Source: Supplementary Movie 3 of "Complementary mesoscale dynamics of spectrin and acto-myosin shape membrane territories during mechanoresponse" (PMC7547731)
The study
The authors ask how the spectrin membrane skeleton, a protein meshwork under the plasma membrane, reorganises relative to actin and myosin when cells spread, contract or are mechanically challenged. They use mouse embryonic fibroblasts.

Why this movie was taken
It follows both proteins under the cell body while cells spread on fibronectin-coated glass, with or without blebbistatin (50 µM, inhibits myosin-II). Live TIRF microscopy, which shows the region close to the glass. Left half: untreated cell; right half: blebbistatin. Middle row: GFP-βII-spectrin (green), RFP-actin (magenta) and merge; the white box appears to mark the region enlarged in the top row (single channels in inverted grey, dark = bright signal; then merge). Bottom row: particle image velocimetry (PIV) flow fields for each channel, then a cross-correlation map: yellow = the two flows are similar in speed and direction, blue = they are not. Printed clock 0 to 290 s, about 5 s per frame. Scale bar 10 µm.

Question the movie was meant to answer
How do spectrin and actin move relative to each other under a spreading cell, and does myosin-II activity matter for this?

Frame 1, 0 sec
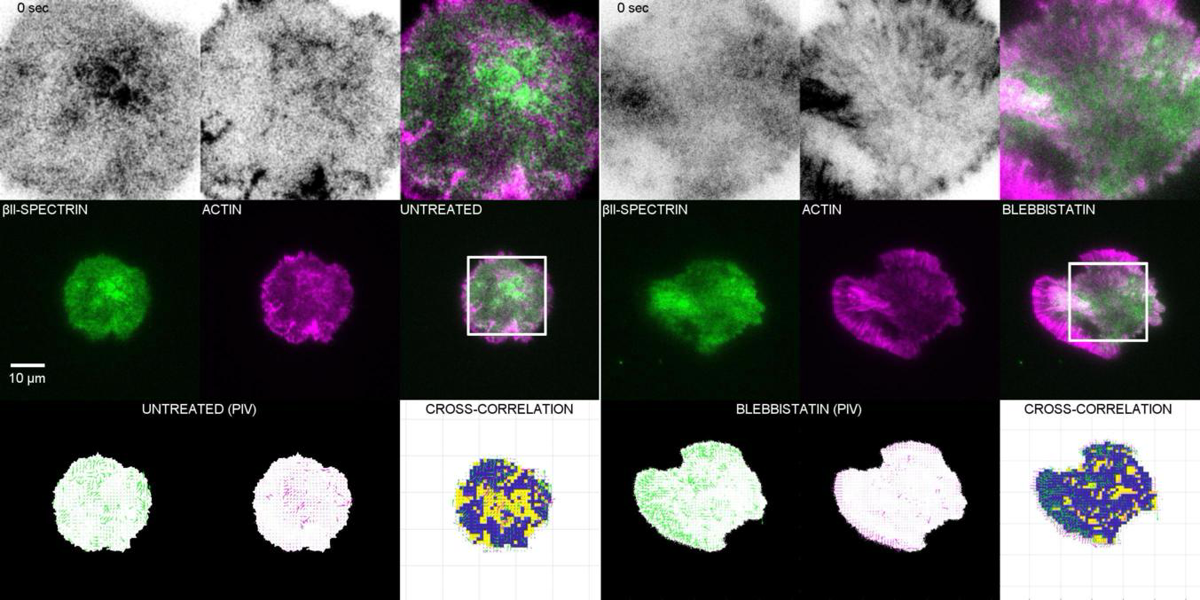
Each fibroblast is settling onto fibronectin, and its cortex is already divided into zones. βII-spectrin pairs with αII-spectrin into long, flexible tetramers that crosslink short actin filaments and tie them to the membrane. Actin also polymerises at the cell edge, pushing the membrane outward, while myosin-II pulls on filaments behind it and helps drive their inward flow. The experiment asks whether spectrin is carried along with moving actin or rearranges independently, and whether that coupling needs myosin-II, which blebbistatin inhibits by blocking its force-producing step.

The untreated cell is nearly round, as expected of early, non-polarised spreading. Its actin is concentrated in a ragged, spiky rim and in folds that are probably ruffles, whereas spectrin fills the cell body, is richest near the centre and fades before the outermost actin. The blebbistatin-treated cell is lobed, with a broad actin-rich lamella on one side and fine radial actin bundles. Its spectrin is strongest at the base of that lamella and weak toward its edge, so this separation does not seem to require full myosin activity.

Matched spectrin and actin flow forms larger patches in the untreated cell, mostly beneath its body, and smaller, scattered ones with blebbistatin. This single, noisy map is only a starting point.

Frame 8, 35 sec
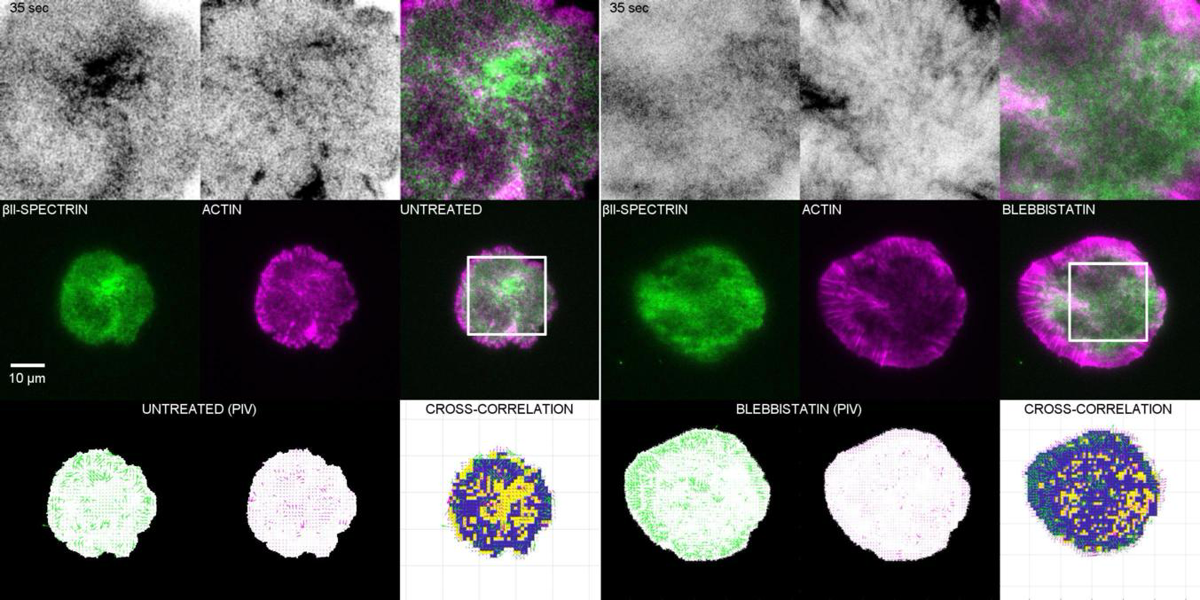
Without full myosin-II activity, the fibroblast still spreads quickly, because actin polymerisation at its edge needs no myosin pulling. Thin actin-rich arms reach into both indentations by 10 s, and the gaps largely close by 15 to 20 s. By 35 s the cell is nearly round and has gained about half its area, with an almost continuous actin rim that stays thin on one flank, so its earlier lobes were a passing stage of spreading. βII-spectrin broadens more slowly and stays about 3 µm behind the new rim; its dense patch at the lamella base fades into a more even distribution. New lamella therefore seems to form first as actin-rich, spectrin-poor cortex.

The untreated cell enlarges by about a fifth. Its central spectrin gathers into a denser cluster with a strand toward the edge, while small actin foci appear beneath the body, probably pulled together by myosin-II. Matched flow repeatedly favours this central region but stays scattered with blebbistatin, consistent with contractility coupling the two networks, though these are single cells at different spreading states.

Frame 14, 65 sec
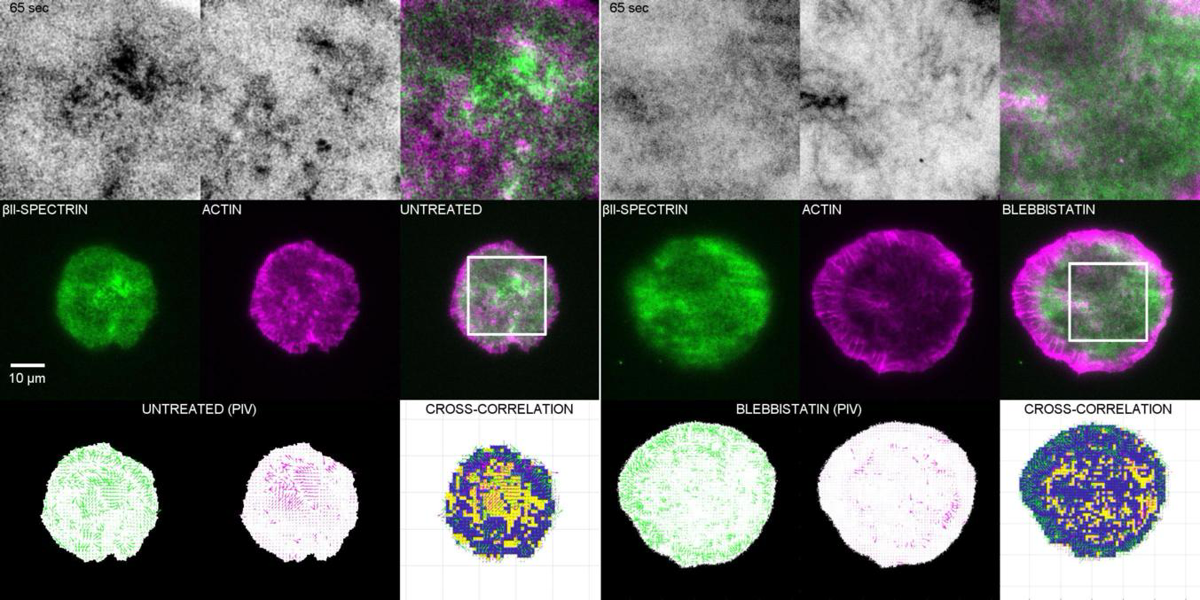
Beneath the untreated cell, the cortex is condensing into actomyosin-like clusters. Actin foci coarsen from about 45 s, and by 65 s they stand out across the cell body. The compact spectrin cluster loosens after about 55 s, splitting into clumps and shifting sideways. Foci at 65 s are not enriched in spectrin, so the two proteins can move together while occupying different patches. Matched flow consolidates centrally from 55 s, and at 65 s both networks show a burst of coherent central flow. Myosin-II pulling on a linked network is the likely cause, though myosin is not imaged and foci of pure actin assembly would look similar.

With blebbistatin, spreading continues but slows to roughly half its earlier rate once the cell is round. The late-spreading flank is briefly unstable: gaps and spiky ends open in its actin rim at 40 to 50 s and close by 60 s, so protrusion there stalls and restarts. Elsewhere the rim grows denser rather than wider, and spectrin fills out toward its inner border. Comparable foci do not form inside, and matched flow remains fragmented. Some actin movement persists just behind the rim, perhaps driven by polymerisation or residual myosin activity.

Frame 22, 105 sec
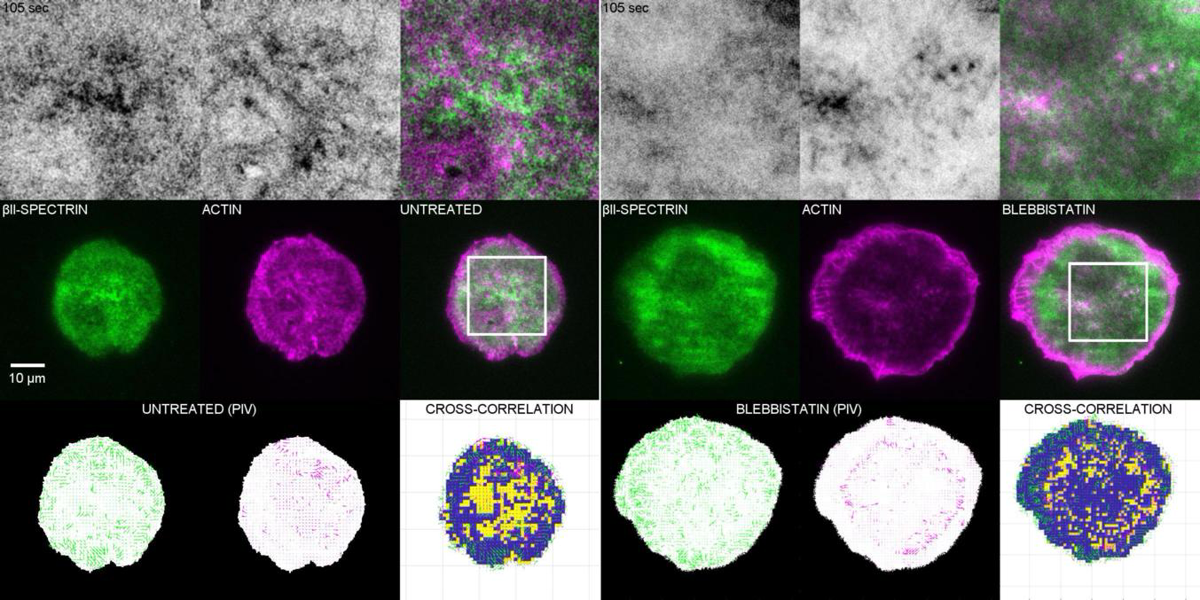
Beneath the untreated cell, actin now condenses into longer-lived nodes while spectrin spreads into a looser mesh, and both drift inward from one side. Two neighbouring actin foci persist throughout, thicken by about 85 s and draw together by 100 s, with faint strands linking nodes. Between 75 and 105 s, spectrin and actin lying between the centre and one edge both move about 1.3 µm toward the cell centre, and the spectrin cluster frays into a broad band. Myosin-II pulling on a linked cortex would explain this shared travel, though myosin is not imaged. From about 90 s, spectrin thins in a rounded patch where diffuse actin remains, so the two separate locally. A small hole in both signals there may be membrane lifting off the glass. Matched flow fluctuates but keeps large central patches.

The blebbistatin-treated cell spreads slowly; its actin rim narrows overall and sends out small points, while spectrin follows outward. Discrete actin foci appear inside it from about 75 s, clearest at 105 s, so their earlier absence was not lasting. They barely move, and could reflect local polymerisation or residual myosin activity, since blue light degrades and can inactivate blebbistatin (PMC4886532). Matched flow stays fragmented.

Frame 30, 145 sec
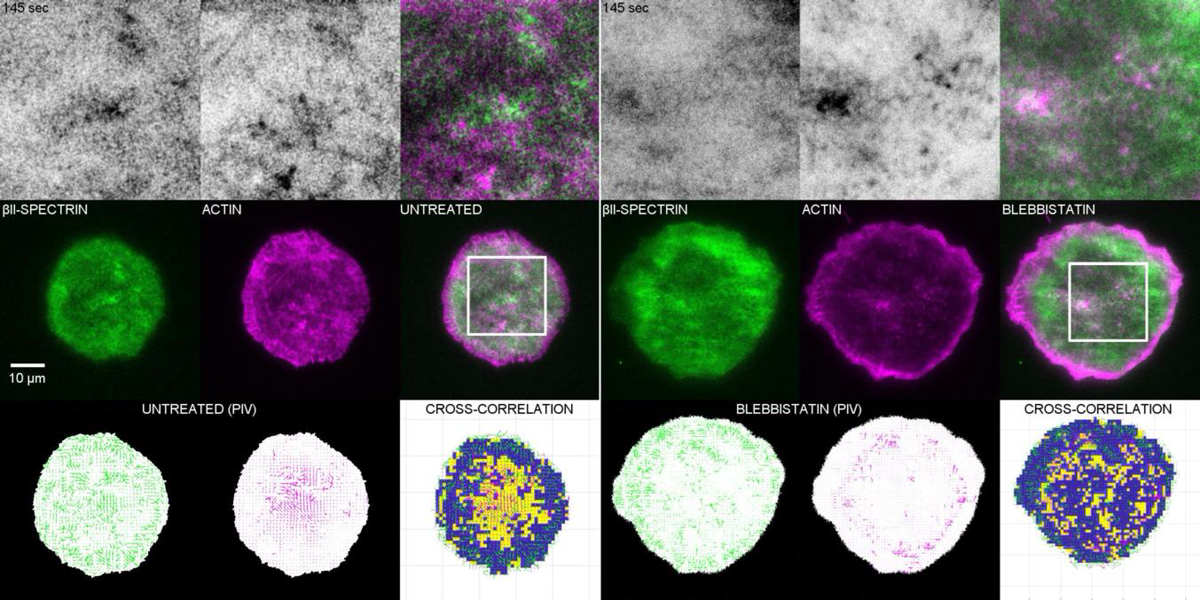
Beneath the untreated cell, the linked spectrin–actin cortex is being drawn apart at its centre. Actin nodes nearest the side where peripheral actin is broadening already drift outward by 1 to 1.5 µm before 130 s, while nodes on the other side barely shift and the spectrin band condenses into clumps. Between 130 and 145 s the groups separate: the central spectrin clump and neighbouring actin nodes move about 1.7 µm one way, while a second spectrin clump and a line of actin foci move about as far the opposite way, and a gap low in both proteins opens between them. The cell edge creeps outward on all sides, so this is internal flow rather than whole-cell drift. Actin flow is strong and coherent centrally, and matched flow fills much of the body but not the margin. Two proteins moving together in opposing directions suggests a physical link. Uneven myosin-II pulling could split the cortex this way, but myosin is not imaged. The notch closes as spreading continues; the small hole almost disappears, fitting membrane re-contacting the glass.

With blebbistatin, an internal actin patch and weaker foci stay within about 0.3 µm of their places, with only a faint spectrin excess at them. The edge advances little, a fine filopodium-like process appears beside it by 135 s, and matched flow remains fragmented.

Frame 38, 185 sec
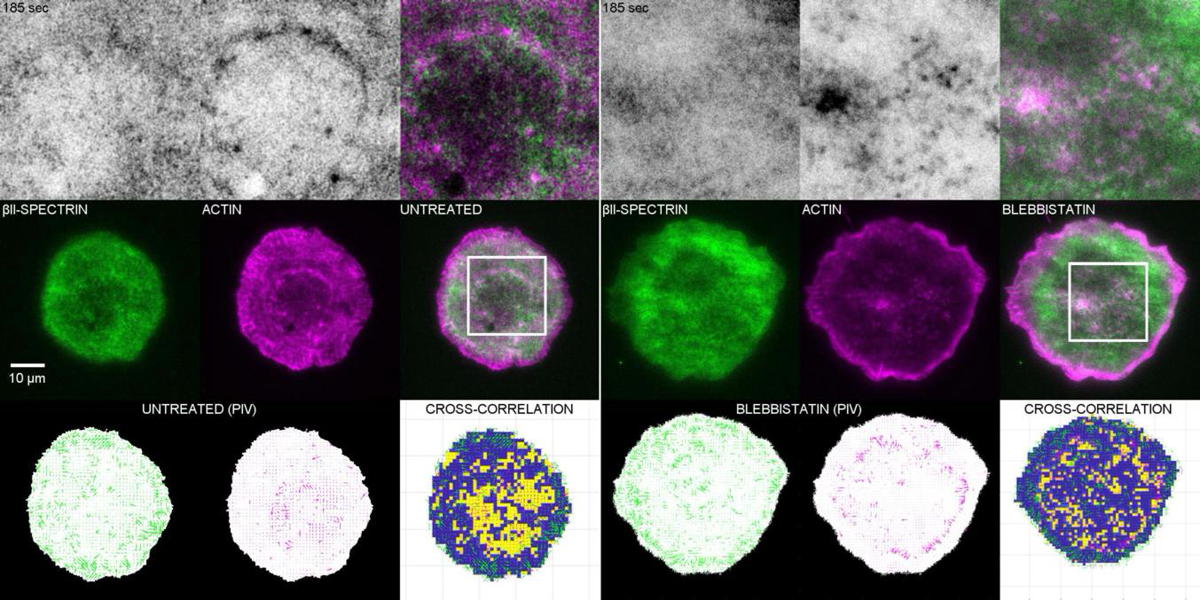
Beneath the untreated cell, the cortex opens into a cleared centre about 15 µm across, bordered by an actin arc. From 145 s the nodes and spectrin clumps continue outward while fading, most of them gone by 165 s, and by 175 s both proteins beneath the centre have fallen to about 40% of their level at 130 s. Faint curved filaments appear by 155 to 160 s and gather into a bundle that by 175 to 185 s forms a nearly closed ring, with spectrin retained loosely along and outside it. The outward movement as clearing begins suggests that linked cortex is redistributed toward the arc, perhaps by myosin-II tension around it. Disassembly, or cortex lifting slightly out of the TIRF zone, could add to the dimming, although sharp actin foci remaining inside argue against complete detachment. A small hole in both signals that grows from 150 s is more likely local lifting.

Central actin flow stays strong until about 175 s, then drops; matched flow breaks up by 180 s and regains large patches at 185 s, so coupling appears episodic.

With blebbistatin, the actin patch persists and small foci multiply in place from about 150 s, mostly staying put for 20 s or more. Neither a comparable arc nor coordinated clearing appears, and matched flow stays fragmented.

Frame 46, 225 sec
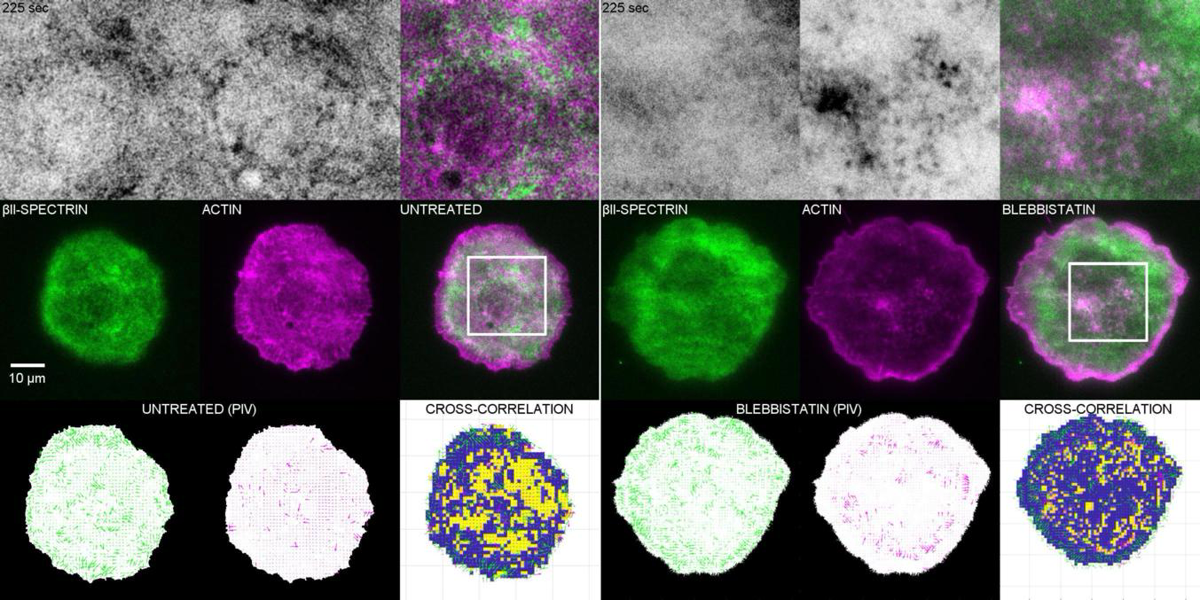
Beneath the untreated cell, the cleared centre is now refilling as the actin arc comes apart. Central actin flow revives at 190 to 200 s without net displacement, and the arc holds its place until about 205 s, then fragments and broadens into looser strands and clumps. From 205 to 225 s spectrin and actin around the sparse zone both move inward by about 0.7 µm, leaving a smaller rounded area depleted of both, while spectrin gathers in patches just outside it, beside the actin-rich strands. The arc therefore lasted about a minute, and the clearing is already reversing. Shared inward movement favours flow of linked cortex, probably myosin-driven, although cortex settling back onto the glass could add signal. Matched flow keeps large patches and reaches further toward the margin at 225 s, although printed actin flow is then weak.

With blebbistatin, the actin patch and foci stay in place; some foci brighten, so they form two loose groups near the patch without travelling there, and spectrin is only faintly raised at them. The edge barely advances and the actin rim dims relative to the interior, as if edge polymerisation is winding down. Matched flow stays fragmented.

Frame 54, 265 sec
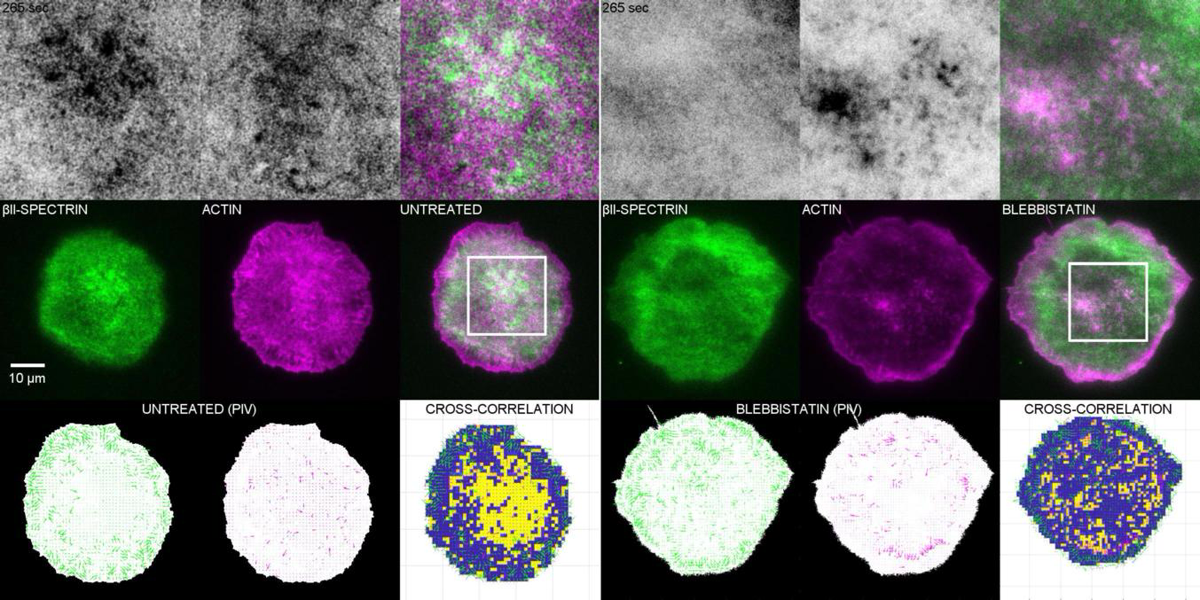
Beneath the untreated cell, the cortex has refilled the cleared centre and is condensing again, with spectrin and actin drawn inward together. Between 225 and 265 s features of both proteins converge on the centre by about 2 µm in all. The depleted zone is largely gone by 240 s and its small hole shrinks, while spectrin patches beside it merge into a dense, clumpy cluster that keeps strengthening. Actin thickens into a diffuse band there, without re-forming an arc or the earlier large nodes, and both signals exceed their levels before clearing. At fine scale the two proteins still interleave. Matched flow briefly forms a ring around the clearing at 230 s, then fills it and remains a compact central domain, leaving the margin unmatched. Printed flow is weak because the convergence is slow, but its shared inward direction fits myosin-driven contraction of a linked network; re-contact with the glass could add to the refilling. At the margin, actin edges outward while the spectrin border almost stalls.

With blebbistatin, the actin patch and foci barely move, spectrin stays smooth apart from a faint excess at them, and matched flow remains fragmented. The fine filopodium-like process persists beside a nearly stationary edge, showing that thin protrusions can be maintained.

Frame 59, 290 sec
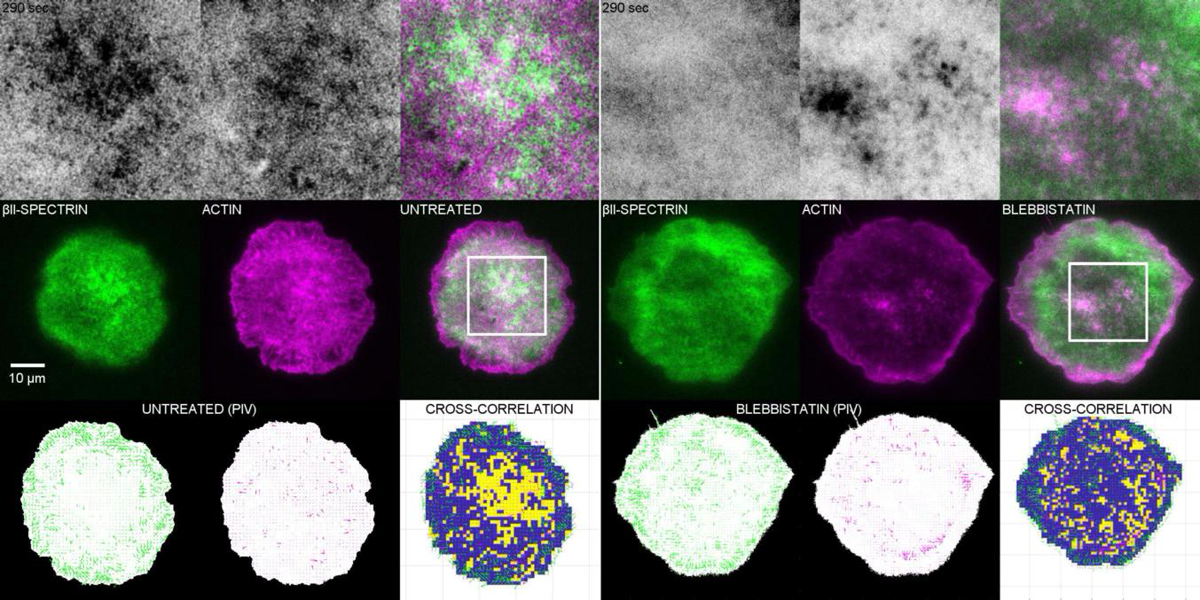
Beneath the untreated cell, the newly condensed cortex holds together and still draws slowly inward, while the edge becomes less even. Spectrin and actin features both converge by a further 0.4 to 0.5 µm, about half the earlier rate, and the dense, clumpy spectrin cluster keeps brightening slightly, with a faint spectrin-poor strip beside it by 290 s. Actin remains a diffuse, interleaved band without new large nodes or an arc. Matched flow breaks into looser patches around 275 to 280 s, then gathers to one side of the centre, consistent with slow co-movement as contraction subsides. From about 275 s, small indentations form at the margin while neighbouring stretches hold or creep outward, suggesting that protrusion is now locally uneven, perhaps with brief retraction. The spectrin-poor margin has widened to roughly 2.3 µm, because actin advances without spectrin following.

With blebbistatin, the actin patch and foci hardly change, spectrin shows only a faint excess at them, and matched flow stays finely scattered. Across the movie, this contrast supports myosin-II helping spectrin and actin move together without overlapping fully, while spreading continues without its full activity; two cells at different spreading states cannot prove it.

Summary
A spreading fibroblast extends its edge by actin polymerisation, while the cortex behind it, where spectrin tetramers link short actin filaments to the membrane, is reorganised, probably by myosin-II. The untreated cell widened from roughly 29 to 46 µm. Beneath it, actin foci coarsened by 65 s into nodes beside spectrin clumps, and both proteins drifted inward from one side (75–105 s). Between 130 and 145 s the central cortex was drawn apart: spectrin clumps and actin nodes moved about 1.7 µm in opposite directions. Both proteins then fell to about 40% beneath the centre, bordered by an actin arc (about 160–210 s). From 205 s both converged inward by 2 to 3 µm, and the centre refilled and condensed to 290 s. The blebbistatin-treated cell, already larger and lobed, filled its indentations by about 20 s, then slowed. Its spectrin stayed comparatively smooth, while an actin patch persisted and foci appeared from about 75 s, multiplied from about 150 s and barely moved. Its spectrin-poor margin narrowed from about 3 to under 1 µm; the untreated margin widened late. Matched flow formed large central patches in the untreated cell, strengthening and breaking up repeatedly, but stayed fragmented with blebbistatin.

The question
Partly answered. In the untreated cell, spectrin and actin often move together beneath the body while occupying neighbouring patches: apart at 130–145 s, together again from 205 s. At the margin they seldom match. Matched flow covers roughly 20–29% of the untreated cell but 6–14% with blebbistatin, where interior actin features shift by under about 0.3 µm although the cell still spreads. This supports myosin-II promoting coordinated flow rather than being needed for spreading itself. Later work in fibroblasts agrees that blebbistatin dissolves spectrin clusters and that local myosin pulses shift spectrin (PMC11231315). It is not proof: there is one cell per condition here, starting size and shape differ, myosin is not imaged, and matching can look low where spectrin texture is faint, as with blebbistatin.

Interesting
First, spectrin lags behind new actin-rich lamella in both cells, then fills outward as the blebbistatin rim narrows. Spectrin may join only after the dense, growing actin network matures. Confidence in the lag is high, in the cause low. Test by photoactivating spectrin near the edge, with and without Arp2/3 inhibition.

Second, the untreated centre splits, clears of both proteins inside an actin arc, then refills within about 90 s. Opposing movement before clearing and convergence during refilling favour a contractile pulse in linked cortex. Membrane lifting could add to the dimming, and a ventral actin wave could make a similar arc; such waves occur infrequently in mouse embryonic fibroblasts, and in other cells do not need myosin-II (PMC3206032). Confidence in the event is high, in contraction moderate. Test with a membrane dye, interference reflection microscopy and labelled myosin light chain.

Third, actin foci under blebbistatin mostly stay in place, with spectrin only slightly raised at them, which crosstalk could contribute to. They may be polymerisation or adhesion sites, or reflect myosin recovering as blue light inactivates the drug (PMC4886532), although their immobility gives no sign of renewed pulling. Confidence in their persistence is high, in their identity low. Test with photostable para-nitroblebbistatin, Arp2/3 inhibition, and cortactin or vinculin labelling.

